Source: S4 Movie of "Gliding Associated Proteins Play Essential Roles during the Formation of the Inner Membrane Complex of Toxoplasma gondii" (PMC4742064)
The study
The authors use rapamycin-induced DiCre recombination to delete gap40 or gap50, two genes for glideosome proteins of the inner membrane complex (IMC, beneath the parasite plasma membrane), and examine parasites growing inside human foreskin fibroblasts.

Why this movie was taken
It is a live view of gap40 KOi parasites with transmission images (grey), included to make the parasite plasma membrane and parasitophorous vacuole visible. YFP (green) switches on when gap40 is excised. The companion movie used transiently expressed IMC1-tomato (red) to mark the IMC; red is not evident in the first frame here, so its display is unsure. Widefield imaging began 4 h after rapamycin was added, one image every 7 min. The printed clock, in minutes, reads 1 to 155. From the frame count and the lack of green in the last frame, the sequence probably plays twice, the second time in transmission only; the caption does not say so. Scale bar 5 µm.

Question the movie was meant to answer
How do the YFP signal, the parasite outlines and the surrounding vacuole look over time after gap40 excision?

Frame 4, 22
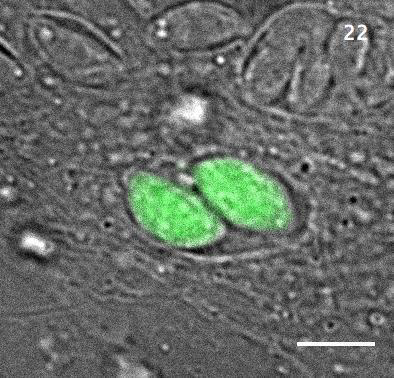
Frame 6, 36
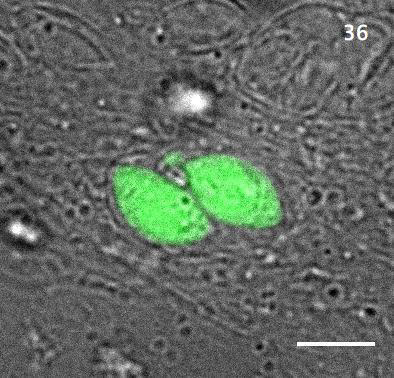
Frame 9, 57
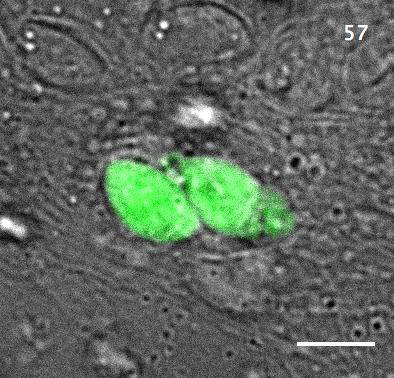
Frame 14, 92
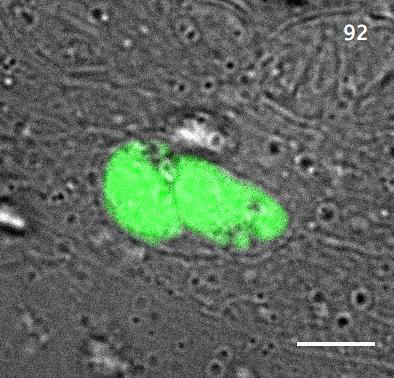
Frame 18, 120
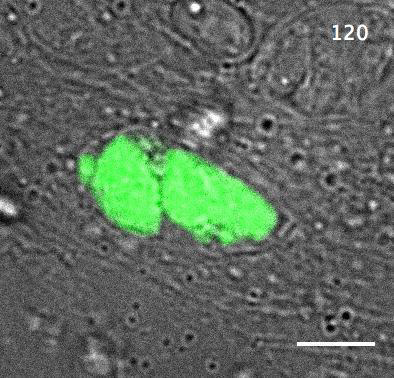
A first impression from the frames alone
The two sisters give way first at opposite poles, and the largest early lobe is at the presumed apical end. Frames: the first parasite buds at the end away from the notch at clock 43 and carries a broad lobe there by 57. The sister's first clear change, from about 64, is at her notch-side end. Established: sister parasites are usually joined basally at a residual body, so if the refractile notch body is one, the notch ends are basal. Inference: the first parasite then fails apically, where the apical cap and microtubule origin might be expected to brace the cell best. One guess is that the mother's IMC is being dismantled on a normal late-division schedule with no daughter ready to take over the plasma membrane. Polarity is not marked here.

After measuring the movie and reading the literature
Bulges start at different ends in two parasites
In one pair of Toxoplasma parasites losing the gap40 gene, cytoplasm bulges out first at the notch between the cells, then at the far end of one cell, then at the other cell's opposite end; which end is the front is unmarked, and the paper's own figure already shows these bulges.

The test this finding most needs, a marker of the apical or basal end, does not exist in these movies. What can be said rests on two cells in one vacuole, with no independent repeat.

Toxoplasma keeps its shape with an inner membrane complex (IMC) beneath the plasma membrane and builds two daughters inside the mother. The first reader saw the sisters bulge at opposite poles after gap40 excision, one presumably apical, and guessed that the mother's IMC was being dismantled on schedule.

The bulges are real. Movie S3 is the same vacuole with IMC1-tomato. The right parasite's lower-right end puts out YFP beyond the IMC1 envelope from clock 43, 0.95 um2 growing to 8.3 by clock 92, with none in frames 1-6. The left sister's first lobe appears at her upper-left end at clock 64. The cells are nearly parallel, so the lobes point in opposite directions.

The order is not as claimed. A YFP bulge at the notch comes first, rising from 0.06-0.07 of body level to 0.44 by clock 29, 14 min before the far bud. It may be a residual body filling with cytoplasm. The paper's Fig 7a marks it, and marks the right cell's far end.

An IMC1 speck in the notch resembles specks left in the remnant as control daughters emerge. It lies 1.2-1.4 um from the right cell's near pole, so her far end is probably apical. It lies 3.3-3.6 and 4.6-5.2 um from the sister's two poles, so 'notch-side is basal' does not hold for her. End widths and daughter positions do not help.

IMC1 behaves differently at the sites. The right cell's far lobe is IMC1-poor (about 7 against 35), and her rim fades there, the upper-right sector from 3.1 to 0.5 between clocks 43 and 71, while her W and NW rim stays to clock 120. The sister's lobe (15 falling to 10) and the notch (15-31) are not clearly poor, and the sister's rim beside her lobe is still detected. So a local rim loss is seen in 1 of 2 cells. By clock 134 both rims weaken.

Scheduled dismantling is neither supported nor excluded. Daughter structures stay stunted from the first frame, and control mothers show lobes beyond both daughter ends. Normal emergence comes about 180-210 min after initiation, but initiation here precedes filming. Light damage or osmotic swelling is also untested.

The nearest result is the source paper itself, which reads YFP outside the IMC as separation of plasma membrane and IMC. What is left is the timed order and a tentative pole for one cell. Polarity, plasma-membrane and maternal IMC markers in many vacuoles would settle it.

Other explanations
1. Scheduled dismantling of the mother's IMC with no daughter to take over (first reader), about 20%. For: daughters stay stunted; control lobes occur at both ends late in division; emergence normally follows maternal IMC disappearance; both rims weaken by clock 134 and body IMC1 falls from 42 to 30, which bleaching could also give. Against: the rim is lost on the lobe side first, with others retained for an hour or more; normal emergence comes about 180-210 min after initiation, but initiation precedes this movie, so the schedule cannot be dated.
2. Specifically apical failure, about 10%. For: the right cell's far end is opposite the residual-body candidate (1 of 2 cells). Against: the notch bulge is earlier; the sister's lobe is at the opposite end of a near-parallel axis; end widths do not separate apex from base.
3. Osmotic swelling or light damage, about 10%. For: KOi parasites survive dilute medium less well. No unexcised cell was filmed in YFP under the same light, so not excluded.
4. Rising YFP revealing a pre-existing lobe: rejected for the far lobe, which carries YFP at 37% of body at clock 43 (46 against 124) with none before. For the notch, a pre-existing residual body filling with YFP is likely and not excluded.

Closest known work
Nearest: PMC4742064 (source, opened). Same vacuole, same bulges at the notch, far end and sister's side, same IMC1 comparison. Left as new: only the timed order, the sister comparison and the tentative pole assignment, from 2 cells.
PMC4134349 (opened, passages): normal IMC cycle; daughters emerge about 180-210 min after initiation, maternal IMC recycled, cytoplasmic bridge remains; no gap40 loss or blebs in passages read.
PMC11377541 (opened, passages): maternal scaffold disassembles at emergence, mother's conoid goes to the residual body; no blebs in passages read.
PMC6344517 (opened, passages): GAPM1a loss gives IMC abnormalities, with protein persisting at both ends; no bleb map in passages read.
PMC8545131 (opened, passages): IMC32 depletion collapses the IMC; no bleb position in passages read.
PMC11421793, PMC13175489 (search openings only, not opened): alveolin mutants with morphology defects.

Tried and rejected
End taper and shape skew as polarity readouts: no consistent difference. Daughter IMC1 position along the axis: near the middle, -0.4 to +0.7 um. Opening-based lobe detection loses the far lobe after clock 64 as it merges with the body. My earlier statement that the envelope area (50-57 um2) shows an intact sheath was too strong: it includes glow from bright daughters, and is replaced by the ridge test. 'IMC1-poor lobes' was narrowed from all sites to 1 of 3. S1 for repeats: too packed. S2 lobe areas mix halo and lobe, unused. Searches found no pole-specific blebbing in titles or abstracts.

